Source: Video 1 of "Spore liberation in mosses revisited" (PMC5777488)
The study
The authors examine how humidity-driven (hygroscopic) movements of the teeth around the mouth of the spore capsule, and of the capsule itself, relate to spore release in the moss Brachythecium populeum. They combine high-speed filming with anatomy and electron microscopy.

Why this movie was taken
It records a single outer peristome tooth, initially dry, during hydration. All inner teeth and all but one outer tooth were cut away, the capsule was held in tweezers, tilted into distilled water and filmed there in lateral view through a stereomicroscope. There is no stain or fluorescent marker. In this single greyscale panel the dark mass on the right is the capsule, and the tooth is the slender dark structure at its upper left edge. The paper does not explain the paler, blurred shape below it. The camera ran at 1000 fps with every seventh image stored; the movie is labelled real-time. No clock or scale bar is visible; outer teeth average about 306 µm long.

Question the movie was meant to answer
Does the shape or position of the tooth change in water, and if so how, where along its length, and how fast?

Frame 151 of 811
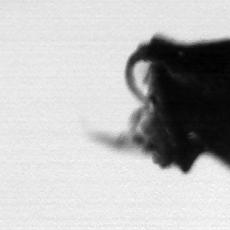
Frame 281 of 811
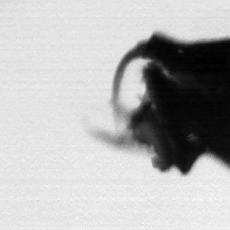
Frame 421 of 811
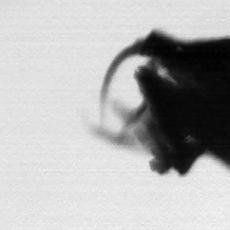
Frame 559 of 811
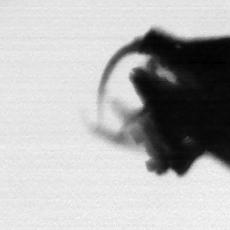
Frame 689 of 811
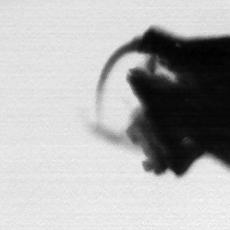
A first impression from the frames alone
Dark material inside the mouth advances until the mouth profile changes from concave to strongly projecting. Seen: the inner edge is concave in frames 1-24, roughly straight around frame 151, and a blunt wedge well ahead of the rim by frame 559. In the kymograph the wedge enters the sampled line near frame 290-300 and its lower boundary is still descending at the end, after the tooth has settled. Inference: this is a second, slower and larger hydration movement. Brachythecium has an inner peristome with a basal membrane, so its cut base is a candidate; a swelling spore mass or a cut piece of near-side rim are others. If the inner base pushes outward in water, it could plug the mouth independently of the outer teeth.

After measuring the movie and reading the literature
Cut moss capsule mouth gapes underwater
In one moss capsule with its mouth cut back, a dark piece of the mouth edge swung outward in water and left an open gap behind it, still creeping after the single remaining tooth had settled; what the piece is and what drives it are untested.

The tests that would identify the moving tissue (an end-on view, a section, an uncut control, a second immersed cut capsule) do not exist in this data set, so what follows is seen in one capsule, and cause is inferred.

In this film a dry, trimmed moss capsule is dipped in water to watch one tooth bend. The first reader noticed the hollow mouth edge turning into a blunt wedge. That is real. After the plunge and refocusing end near frame 47, marks on the wall stay almost still, yet the upper mouth edge moves about 28 pixels outward, roughly four times the shift of the outline.

Two further facts change its meaning. A faint line behind the wedge widens into a bright gap, from grey 29 to 168 against a background of 210, narrowing slightly at the end. The wedge is therefore an edge piece swinging away, not a mass filling the mouth. And the mouth chord grows 13% while the capsule behind thickens 6%. Most of that growth is on the tooth side, next to the gap, so it may be the cut edge splaying rather than the whole mouth dilating. The tooth reaches 90% of its re-straightening by frame 399, the wedge by 655, the chord by 731. A slower second movement is supported; a larger one is not, since tooth and wedge sweep about equally; plugging is not supported.

I favour a strip of rim freed by a split, probably made during trimming, and carried outward by swelling. Wedge and chord correlate at 0.98, but wedge and tooth also correlate at 0.90, so this is weak evidence of cause. The inner peristome base remains possible: darkness does not exclude overlapping thin layers, though the authors say inner teeth do not move. Capsule rotation may contribute.

The wedge appears in 0 of 5 other movies, none of them a second immersion of a cut capsule. The intact capsule of Video 3A may widen by about 9%, by eye and near the error. The cut capsule of Video 2A, drying, shows no wedge and only 1-3% change, which counts against a large reversible effect. A cut capsule in humid air keeps a flat rim.

The paper describes slow swelling and rim tilt and draws this tooth on a fixed baseline. Wet mouth widening is published for Regmatodon, about 10%. What remains is a seconds-scale record from one damaged capsule: a caution against treating the rim as fixed, not a new mechanism.

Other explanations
1. Cut base of the inner peristome moving outward, about 22%. For: position just inside the tooth base; a pleated inner peristome exists; grey cannot exclude it, since a tooth base alone reaches 38 and overlapping layers could reach 18. Against: a thin sheet in section, and the authors state that inner teeth show no hygroscopic movement. Passive carriage on the rim would fit both.
2. Turn or tilt of the capsule bringing the near rim into profile, about 10% as main cause. For: outline shifts 6-7 px and the chord turns ~2 degrees; a single side view cannot exclude rotation about the long axis. Against: wall spot and notch stay within about 3 px while the wedge moves ~28 px and a gap opens.
3. Swelling spore mass, about 5%. For: opaque. Against: firm edge keeping its shape, hinge-like motion, light passing beside it.
4. Focus, drift or brightness flicker, under 3% after frame 47; frames were normalised to background.
Separate from all of these: loose grey flaps lower in the mouth move at frames 93-151 and ~560-579.

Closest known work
PMC10656297 (Regmatodon declinatus; passages opened) is nearest: 'expansion movements in the capsule mouth', circumference 1.42 -> 1.56 mm on wetting, about +10%, with endostome length unchanged. Same: the wet mouth widens by a similar amount. Differs: another species; the passages read give no seconds-scale curve and no split rim. PMC5777488 (source, opened): capsule swelling and rim tilt, slower and not measured at the mouth. PMC6303758 (passages): in double peristomes only the exostome is hygroscopic. PMC11282784 (passages): tooth structure; no mouth widening in what was returned. Left as new: a seconds-scale record in one B. populeum capsule of the cut mouth edge gaping on a slower time course than the tooth.

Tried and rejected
Phase correlation locked on to fixed horizontal camera banding (vertical shift ~0 while the outline moved), so it was dropped for template tracking. Wedge template scores before about frame 250 are 0.60-0.88, so early positions rest on contours. Chord fractions 0.5-0.8 were discarded because loose flaps dominate. My first draft said the tooth movement was clearly the larger; the same-measure numbers show the two about equal, so this is withdrawn. It also read the chord as whole-mouth dilation without noting that most of the growth is on the tooth side. The 2A change was given as 1-2%; depending on the column it is about 1-3%. No micrometre conversion: no scale bar. Seconds assume 7 ms per stored frame; Fig. 2 runs to 6.65 s but 811 such frames give 5.7 s. No calls remained to run a detrended correlation or open Figs 4 and 8.

